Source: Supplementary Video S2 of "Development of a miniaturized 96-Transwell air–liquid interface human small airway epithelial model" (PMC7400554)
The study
The authors grow primary human small airway epithelial cells from the distal lung on porous membranes, with air above and medium below, in a robot-maintained 96-well format. They compare these cultures with the usual 24-well format and test them as a model for drug discovery.

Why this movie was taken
It belongs to the check of ciliary function. It shows a 96-Transwell culture four weeks after the apical medium was removed (airlift), with no cytokine or drug treatment mentioned. For such recordings the apical side was washed three times with warm buffer to remove mucus, and the plate was kept at 37 °C. The image is a single greyscale view from a light microscope (32× objective, high-speed camera), with no fluorescent marker. The methods give 100 frames per second for 6 s per region; the playback speed of this file is not stated, and many of its frames are repeats. No clock or scale bar is visible in the supplied frames.

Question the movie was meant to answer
Is there ciliary movement on the culture surface, and if so, where is it and how is it organised in time and space?

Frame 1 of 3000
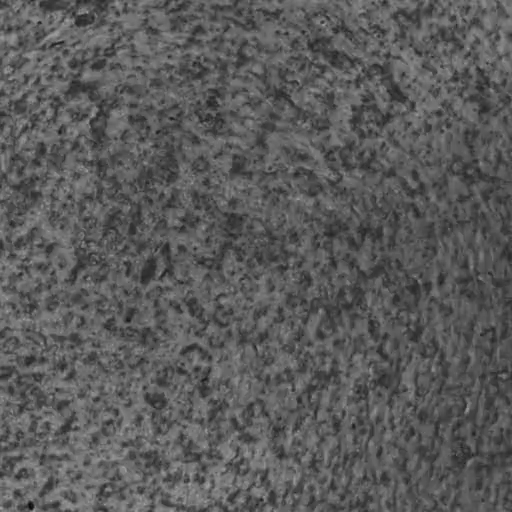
This is a human small airway epithelium rebuilt on a porous membrane, fed from below and exposed to air above. Four weeks after airlift, such cultures typically contain basal progenitors beneath ciliated and secretory cells. Each multiciliated cell carries many motile cilia, in which ATP-driven dynein arms slide the axoneme's microtubule doublets against one another. Regulated sliding bends the cilium into an effective stroke and a recovery stroke, normally several to over ten times per second at 37 °C. When neighbouring cells share a beat direction and fluid flow couples their phases, the tissue can propel mucus; the movie tests whether cilia move here, where, and how coherently.

The epithelium now presents a continuous, finely mottled apical surface with no obvious large gap, but unlabelled contrast cannot separate cilia from cell borders, residual mucus or deeper layers. The texture is granular in much of the field, yet drawn into roughly parallel streaks along one side and slanted differently toward the opposite upper corner. These streaks could reflect aligned surface structures or material carried along a curved path by ciliary flow, though compression may exaggerate them. One frame cannot show beating; changes recurring at fixed sites would point to cilia, whereas travelling texture would point to transported fluid or mucus.

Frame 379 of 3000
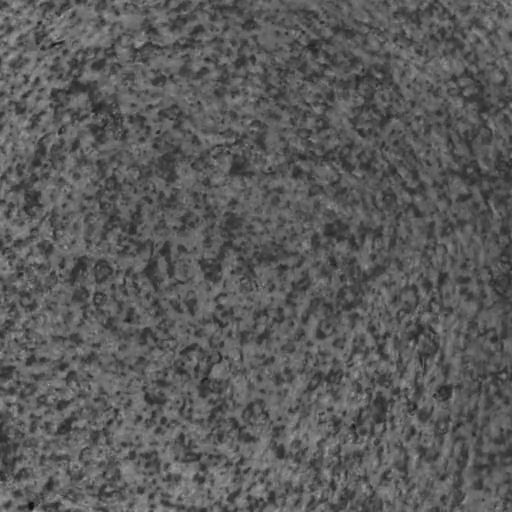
The epithelium's cilia are beating, and their strokes already carry loose surface material along a curved path. Many small spots on the fixed surface brighten and darken rhythmically, about once every 14 file frames, while nearby landmarks hold still. A rhythm tied to fixed sites is what beating tufts of cilia would give and drifting debris would not. The spots are densest around the quieter middle and toward the descending side; on the outer ascending flank passing material hides the surface, so their scarcity there says little.

Dark clumps, probably residual mucus or shed cells, rise along one flank, cross the upper field and descend the other, a counterclockwise arc whose still centre lies nearer the descending side. The streaks noted earlier fit this path, favouring transport-aligned material. Neighbouring multiciliated cells probably share a stroke direction that turns gradually across the tissue. In human bronchial cultures, such swirls overlie circular domains of beat direction and do not depend on the chamber's shape (PMC5799192). The bending of single cilia is not resolved, and the true beat rate is uncertain because playback timing is unknown.

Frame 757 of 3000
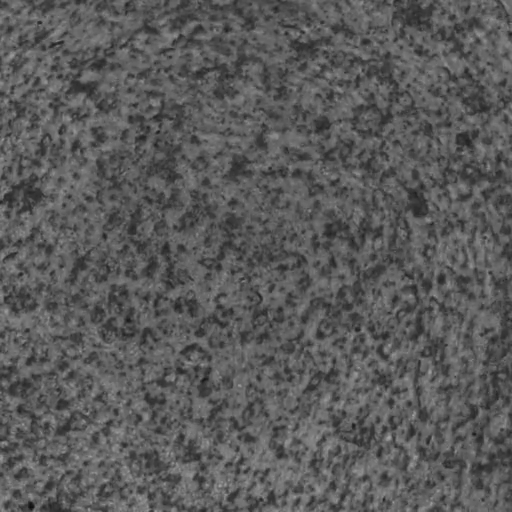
The epithelium keeps driving the counterclockwise swirl, and material moves faster the farther it lies from the still centre. One compact clump, probably mucus or shed cells, climbs about two-fifths of the ascending flank and starts to bend inward, while a clump farther out covers more ground. Material on the descending flank advances only about half as far as the compact clump, but it also lies about half as far from the centre. Both therefore turn through a similar angle, so this difference needs no denser or better-aligned cilia beneath the fast side. Mucus over cultured bronchial cells often rotates in this rigid-body-like way (PMC5799192).

The base behaves differently. A bulky dark mass with trailing strands, probably mucus with shed cells, enters at the foot of the descending flank, swings inward along the lower edge and is leaving it by the end. It moves at only about half the speed its distance from the centre would predict, so drive is weaker there or the mass drags low on the surface. Fixed sites keep flickering at an unchanged rhythm, which fits continuous dynein-driven beating better than leftover washing flow.

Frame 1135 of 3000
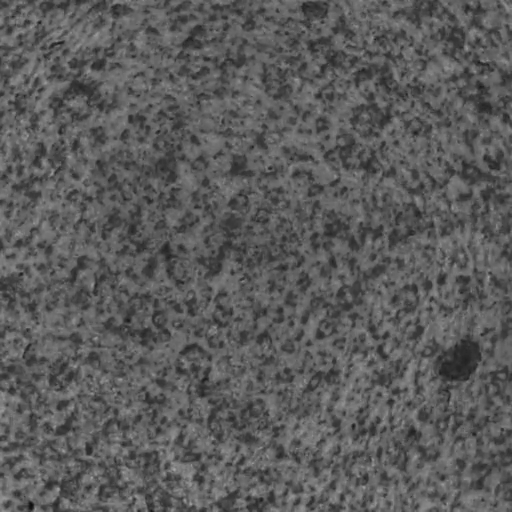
The epithelium now lifts a dense, bulky load up the fast flank, after sweeping another slowly around the base. The dense mass, probably compacted mucus or shed cells, enters at the foot of the ascending flank, gains about a fifth in speed and turns roughly 15 degrees counterclockwise while keeping its compact outline. A small fragment trails it at nearly constant spacing, perhaps tethered by mucus or simply riding in the same stream.

A smaller clump nearer the centre climbs steadily but covers less ground, again fitting faster transport farther out. The compact clump followed earlier bends inward across the upper field at nearly constant speed, while the underlying landmarks stay fixed. Multiciliated cells with gradually turning stroke directions would sustain this path. The mass gains speed while the flicker at fixed ciliary sites keeps the same rhythm, so faster beating is not the likely cause. It is also moving outward into quicker fluid, and may ride higher.

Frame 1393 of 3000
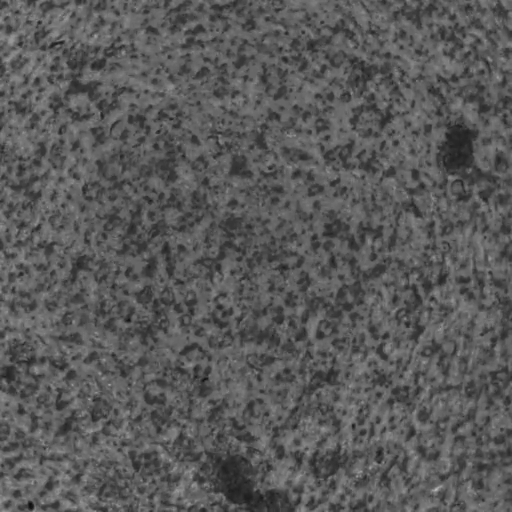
The epithelium's surface flow brings a ragged aggregate around the base of the swirl. The aggregate, probably mucus with shed cells, enters at the lower edge early in this interval and moves toward the ascending flank. Its place and pace match the bulky mass that slipped below the view earlier, so it is probably the same load returning, though it was out of sight in between. It advances less than half as far as the dense mass, more than its shorter distance from the centre explains, so the basal leg is truly slow.

The dense mass quickens by about a tenth and then holds its speed as its path bends from outward to inward. Its long axis turns about 30 degrees counterclockwise, from tilted to nearly upright, as expected for a body carried round with rotating fluid. The trailing fragment keeps its spacing and swings from behind-left to directly behind, fitting the same curved streamline or a tether.

Fixed landmarks stay put, so the epithelial sheet itself is not rotating. Slow basal transport could reflect sparser or less aligned cilia, or an aggregate dragging on the surface.

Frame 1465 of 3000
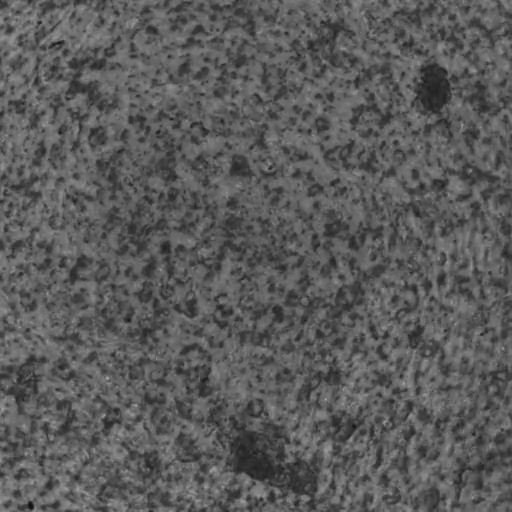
The ciliated surface keeps steering both loads along the swirl, unequally. The dense mass rises and drifts inward around the upper ascending flank at a constant speed. It stays compact and keeps turning slowly counterclockwise, by several degrees, as its path bends, so fluid and load still rotate together. The small ring-like fragment trails at similar spacing, swinging outward behind it, and grows faint at the end, perhaps by leaving focus.

The ragged aggregate is now wholly in view and still travels less than half as far as the mass. It rises at least as much as it moves sideways, turning from the base into the ascending stream. It is nearer the still centre than the mass, which explains part of its lag; weaker drive beneath it or partial grip on the surface could explain the rest. Central landmarks stay fixed while ciliary sites keep flickering, so beating continues under both loads' paths.

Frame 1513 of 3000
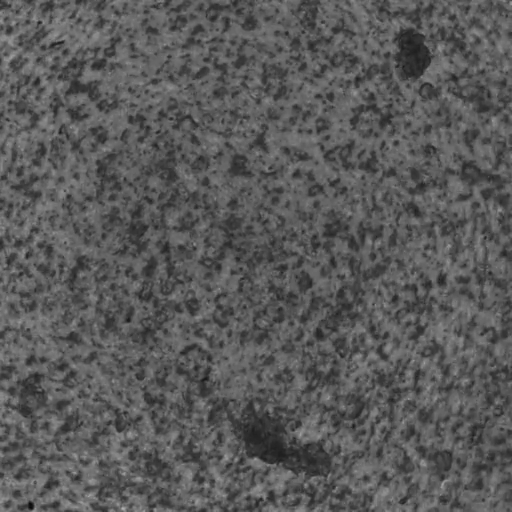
The epithelium keeps the swirl turning, and local flow, more than the weight of a load, now seems to set its speed. The ragged aggregate moves obliquely up and inward about half as far as the dense mass. A much smaller clump just ahead of it climbs at a similar pace, while a round body farther out on the ascending flank travels about twice as far. This fits slower flow nearer the centre and weakens my earlier idea that the aggregate drags on the surface, although both slow objects could be riding low in mucus. The aggregate stays broadside to its motion and barely rotates.

The dense mass continues at near-constant speed along the inward-bending path. Its ring-like companion, faint before, is distinct again at unchanged spacing, so it had probably only dipped out of focus. A patch on the descending flank creeps down, while central landmarks hold still. Continuous ciliary pushing, graded across the tissue, would explain this, but strokes remain unresolved.

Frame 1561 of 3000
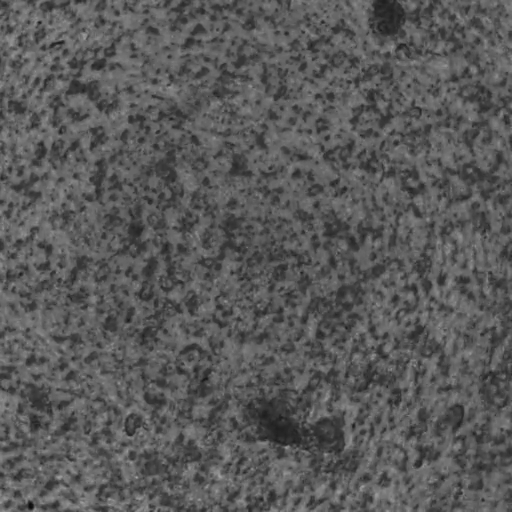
The ciliated surface is turning the ragged aggregate as it carries it. The aggregate's outer lobe, toward the ascending flank, moves up somewhat faster than its dark core, so the whole swings about 5 degrees counterclockwise with no change in length. That is what rotating fluid does to a floating body: the end farther from the still centre travels farther. The lobe rounds up behind a narrower waist, perhaps because soft material, probably mucus with shed cells, is flexing, although a change in focus or height could add to this. Stretching by shear is not visible.

Nearby objects fit the same rotation. The small clump ahead keeps pace with the lobe, while the round body farther out climbs about half again as far, close to the dense mass's travel. The mass begins to leave the view, its ring-like companion still at unchanged spacing, so both follow one stream. The descending-flank patch barely creeps and central landmarks stay fixed. Sustained ciliary beating remains the best explanation.

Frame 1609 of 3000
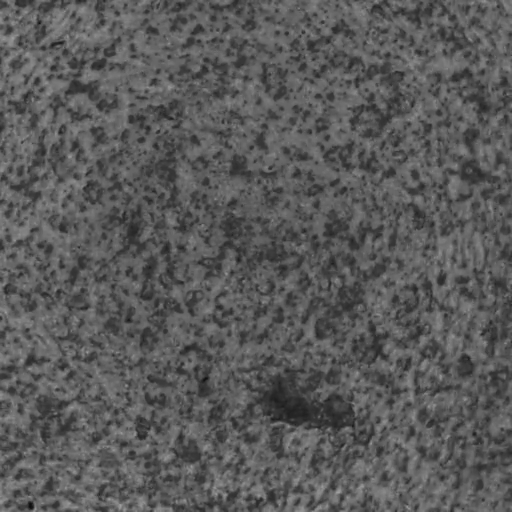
The ciliated surface carries material slowly between the descending flank and the base. The patch coming down that flank creeps downward and inward, and a ring-like body nearby drifts along the base toward the ragged aggregate. Both travel less than half as far as the aggregate. They lie nearer the still centre, but distance alone does not account for such slowness, so the basal leg is probably weakly driven, with sparser or less aligned strokes, or its material rides low in mucus.

The round body on the ascending flank climbs steadily, about twice as far as the aggregate, keeping the outward speed gradient. The aggregate's outer lobe rises more than its core and the whole turns a little further counterclockwise, but the lobe draws closer and the waist fills in without any change in overall length. Soft mucus folding, tumbling or a focus change would fit. The dense mass has left the view. Central landmarks stay fixed.

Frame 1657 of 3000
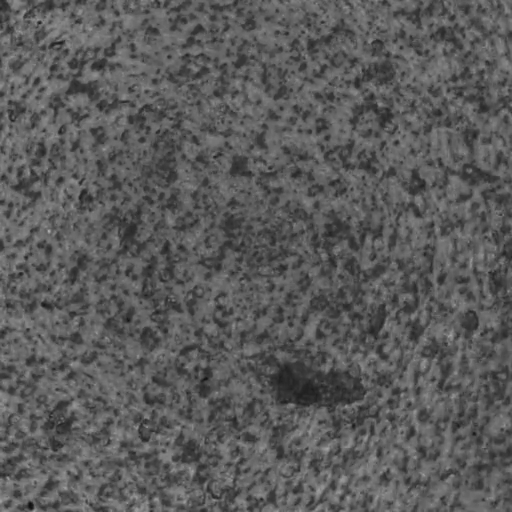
The epithelium's swirl now shows a clear speed gradient across the ascending side. Over the same interval the ragged aggregate advances least, the small clump ahead goes somewhat farther, a clump beyond that farther still, and the outermost round body about twice as far as the aggregate. Objects of such different sizes falling into this order strengthens the idea that their position in the flow sets their pace. Strokes from many multiciliated cells probably couple through the fluid to turn it almost as one body.

The aggregate's outer lobe again rises more than its core, turning the mass to nearly level, and the waist has almost disappeared, leaving one compact body of unchanged length. That favours soft mucus and cells folding or tumbling over progressive stretching, though focus may contribute. The small clump ahead becomes slimmer along its path, through shear or turning.

The descending-flank patch creeps down and inward and the ring-like body at the base hardly moves, partly because both lie near the still centre. Farther out along the base, other clumps do travel, at about half the aggregate's pace, so the basal leg is slow but running. Central landmarks stay fixed.

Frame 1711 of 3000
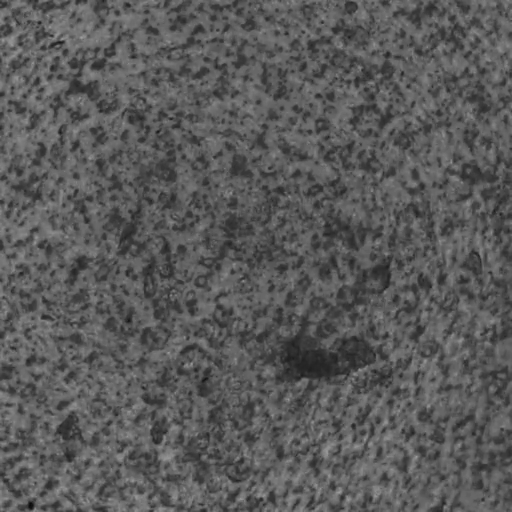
The ciliated surface keeps driving the swirl, and the bodies it carries appear to turn over as they travel. On the ascending side, the slim clump ahead of the aggregate broadens again, while the outer round body narrows to a thin crescent. Flattened, shed cells or mucus flakes rolling in sheared fluid could look like this, as could shifts in focus. The clump's recovery makes turning more likely than lasting shear thinning.

The speed order holds: the outer body climbs about twice as far as the aggregate, with the clump between them. The aggregate's leading edge notches as its outer lobe lifts, while granular material lies along the trailing edge of that lobe. The filled waist was therefore temporary, which fits a soft mucus-cell mass flexing.

The ring-like body near the base drifts toward the ascending side, about half as far as the aggregate moves, so the basal leg is slow but not stalled. Central landmarks stay fixed, consistent with continued ciliary pushing, though strokes remain unresolved.

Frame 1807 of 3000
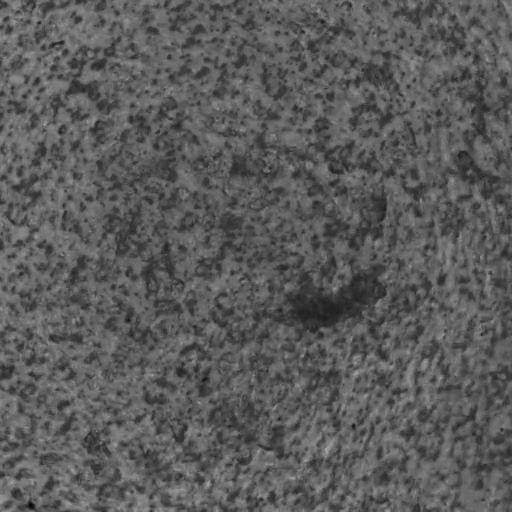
The ciliated surface is bending the ragged aggregate as it lifts it. The outer lobe rises about a third farther than the core and keeps pulling ahead, so the mass turns counterclockwise and curves into a crescent, concave toward its direction of travel. Unlike the waist that opened and closed before, this change builds steadily. It therefore revives the idea that graded flow bends a soft mass, probably mucus with shed cells, though rolling or focus could still contribute.

The clump just ahead climbs about as far as the lobe, and the outer round body about twice as far as the core, as a faster outer stream predicts. That body opens from a crescent to an oval, fades and darkens again, fitting tumbling, although it also crosses a fixed dark patch.

At the base, the descending-flank patch creeps inward. The ring-like body appears to move obliquely upward at nearly the core's pace, so transport probably strengthens toward the ascending side. Central landmarks stay fixed; strokes remain unresolved.

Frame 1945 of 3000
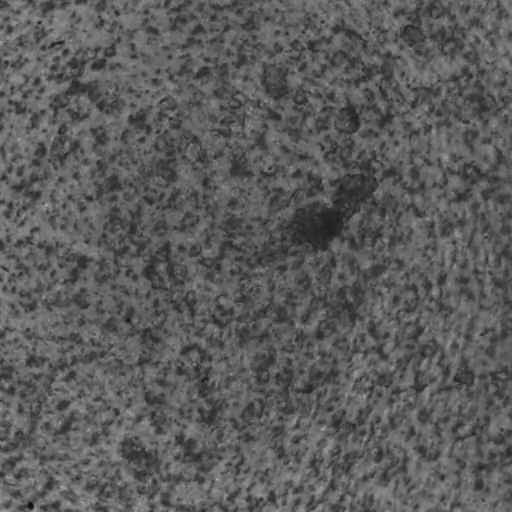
The ciliated surface now turns the ragged aggregate more than it bends it. The outer lobe rises farther than the core and swings inward, rotating the mass about 20 degrees counterclockwise. The crescent straightens into an oblique, two-lobed body with a waist, and the lobes end no farther apart. The curvature I thought was building therefore did not last: the rotating fluid turns a soft but cohesive mass, likely mucus with shed cells, that also flexes or rolls.

The clump ahead travels about as far as the lobe, changing outline repeatedly as if tumbling. It and the outer round body, which goes about one and a half times as far as the core, bend inward together. A fresh round body enters the lower ascending flank and climbs just as fast. The outer ascending stream is now about half again as fast as at the start, while the flicker at fixed ciliary sites keeps the same rhythm. Faster beating is therefore not the likely cause; longer strokes, thinner fluid, or material riding higher could be. The descending-flank patch creeps inward along the base at about half the core's pace. Central landmarks stay fixed.

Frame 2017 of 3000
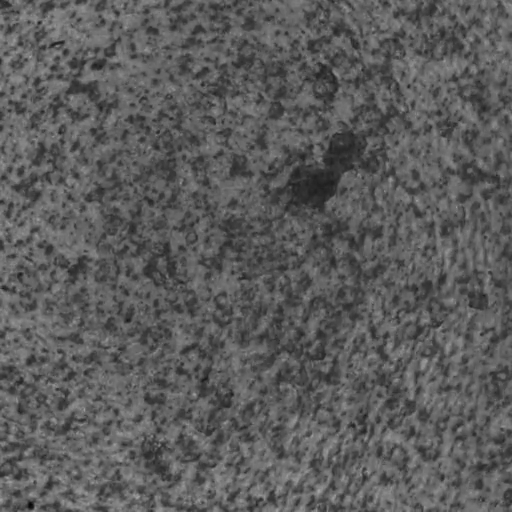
The ciliated surface carries the ragged aggregate almost as one piece, turning it more slowly than before. The outer lobe moves only slightly farther than the core, so the mass swings some 5 to 10 degrees counterclockwise without changing length. The lobe first lengthens into a wedge, then rounds up and darkens, so this soft mass, probably mucus with shed cells, still flexes or rolls, although focus could contribute.

The broader gradient persists: the fresh round body farther out climbs a little over one and a half times as far as the aggregate in steady steps. Headings also differ along the flank over the same interval. That lower body moves up and slightly outward, the aggregate up and slightly inward, and the clump ahead more sharply inward at about the aggregate's speed or a little faster. Stroke directions probably turn progressively among the multiciliated cells beneath, with fluid smoothing the differences.

The older outer body leaves the view, while the basal patch creeps inward at about half the aggregate's pace. Central landmarks stay fixed and their surroundings keep flickering with ciliary beating.

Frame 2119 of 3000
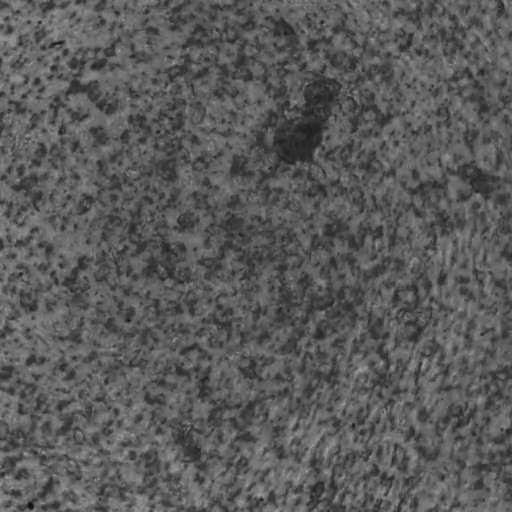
The ciliated surface keeps turning the ragged aggregate as it curves up the swirl. The outer lobe moves about a quarter farther than the core, and the mass swings roughly 10 degrees counterclockwise, mostly in the second half, ending steeper with its length unchanged. Its direction of travel bends inward by about the same angle, so the mass turns with the circulating fluid rather than lining up with it. It remains soft-looking, probably mucus with shed cells, and rolling could contribute.

The round body on the outer flank keeps the outward gradient: it climbs more than twice as far as the core in fairly even steps, then overlaps a fixed dark patch. It travels almost straight up, while the aggregate leans inward and the clump ahead leans more strongly inward, so flow direction still turns along the arc.

At the base, the patch moves toward the ascending side at about two-thirds of the core's pace, and a small clump appears nearby. Fixed central landmarks, continued transport and continuing flicker at ciliary sites support sustained ciliary drive.

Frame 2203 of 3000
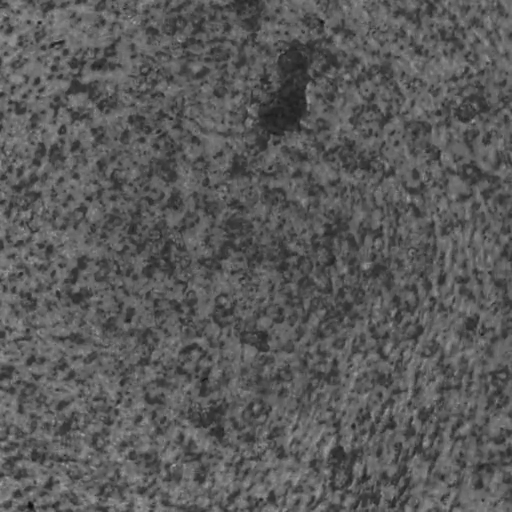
The ciliated surface keeps rotating the ragged aggregate as its path bends inward. The outer lobe moves at least a third farther than the core and more sharply inward, turning the mass about 15 degrees counterclockwise with almost no change in length. Its heading bends by nearly the same amount, so the long axis keeps a steep angle to the stream instead of settling into line with it. The aggregate behaves like a float in fluid that turns almost as one body. The waist fills into a dark column, by folding, rolling or a focus change in what is probably mucus with shed cells.

The round body farther out climbs about twice as far as the core, bends slightly inward, and changes from dark to ringed and paler, probably by tumbling or shifting focus. The clump ahead reaches the upper edge, moving more sideways than up.

The basal patch now rises obliquely at about the core's pace, and the small clump beyond it goes slightly faster. They have joined the stronger ascending stream, so the slow basal leg is local. Central landmarks stay fixed.

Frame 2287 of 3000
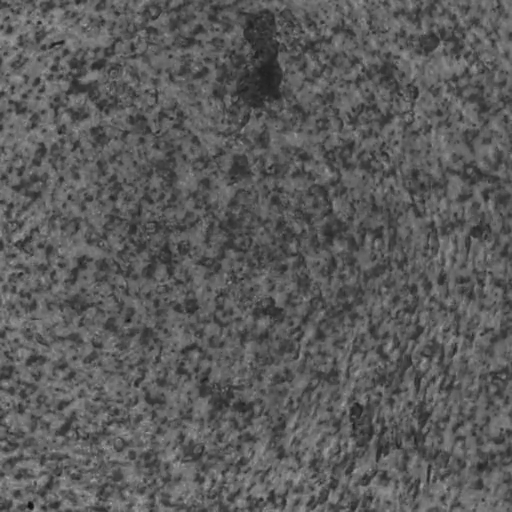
The ciliated surface keeps turning the ragged aggregate with the swirl. Its outer lobe, now leading, advances farther than the core and more sharply inward, swinging the mass another 10 to 15 degrees counterclockwise to about upright. Its heading turns inward just as much, so the angle between body and path does not change. Length barely changes while a waist reopens, so soft mucus and shed cells seem to turn and flex rather than stretch. A body that turns as fast as it travels round the centre points to fluid rotating almost rigidly, with little local shear.

Transport still strengthens outward. A dark clump low on the outer flank climbs almost straight up rather more than twice as far as the core, while the round body above it travels about twice as far and leans inward. At the base, one patch lags behind the core, but a clump nearer the ascending flank outpaces it. This position-dependent flow probably reflects stroke directions that rotate across multiciliated cells, coupled through the fluid. Central landmarks stay fixed.

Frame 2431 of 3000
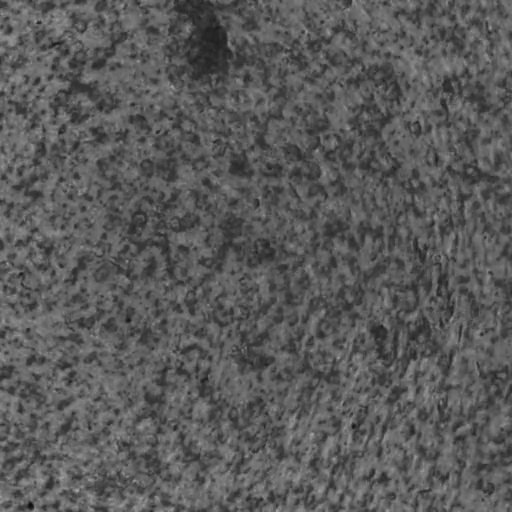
The epithelium's swirl now carries the ragged aggregate around the top of the arc, where transport runs more sideways than up. Its core drifts inward and upward in near-even steps and its axis leans roughly another 20 to 25 degrees counterclockwise, matching the bend of its path. The mass is thus still turning with the fluid at a nearly fixed angle to its travel. The leading lobe is leaving the view, so stretching can no longer be judged and the angle is approximate.

Other loads show how the stream turns. A patch at the base moves up and outward at about two-thirds of the core's pace, and a smaller patch nearer the centre climbs almost straight up at nearly its pace. The dark clump on the outer flank travels about twice the core's distance, but now bends inward where earlier bodies did. Different objects repeating one curved route suggests a stable flow pattern, probably set by stroke directions built into neighbouring multiciliated cells. Central landmarks stay put, and fixed sites keep their beating rhythm.

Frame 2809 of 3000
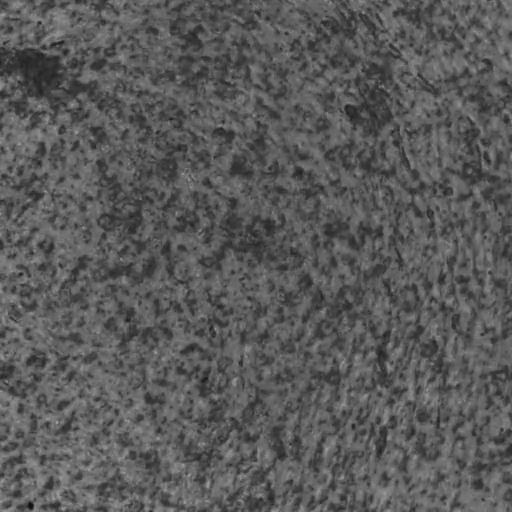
The ciliated surface has now carried the ragged aggregate over the crest of the swirl and begun pushing it down the far side, so one load has traced ascent, crossing and the start of descent. Its core first drifts inward and slightly up, then turns obliquely down in similar steps. It slides past a fixed dark patch without snagging, so it is probably riding above the epithelium. The leading lobe returns to view and the long axis has swung another 45 degrees or so counterclockwise, close to the bend in its path. In all, the mass has turned nearly half a revolution while travelling nearly half way round the centre, as a float would in almost rigidly rotating fluid.

A patch nearer the centre climbs about two-thirds as far as the core, while a clump on the outer ascending flank travels only about a fifth farther. The outer ascending stream as a whole has eased by roughly a sixth from its peak but remains faster than at the start, and the beating rhythm has not changed. Slender strands, probably mucus, slant inward along the upper arc. Fixed landmarks and continued transport fit stroke directions that turn from cell to cell.

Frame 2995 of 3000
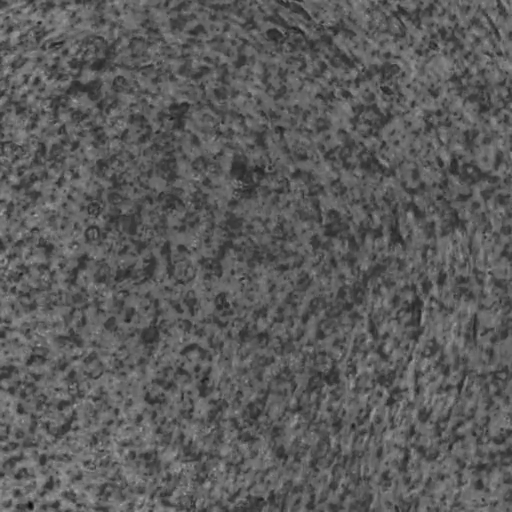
The ciliated surface has carried the ragged aggregate down the descending side and out of view, still moving steadily enough to show no sign of stalling. The dark patch it slid past is unchanged behind it, supporting the idea that the aggregate rode above the epithelium.

The other flank remains active. A slim body, probably mucus or flattened shed cells, climbs about a quarter of the field in near-even steps, up and slightly outward, while a dark clump higher on the arc turns up and inward at a somewhat slower pace. Nearer the quiet middle, a ring-like body, perhaps a shed cell, creeps down and outward at roughly a fifth of that clump's pace, fitting a slow inner orbit.

Fixed sites still flicker at the rhythm seen from the start, so the cilia are beating to the end. The culture thus shows sustained, spatially organised transport, best explained by strokes whose direction turns across the tissue. Sites only a short distance apart share a rate but keep no fixed phase, so beating is not synchronised over the whole field. True beat rate and the stroke direction of each cell are not resolved.

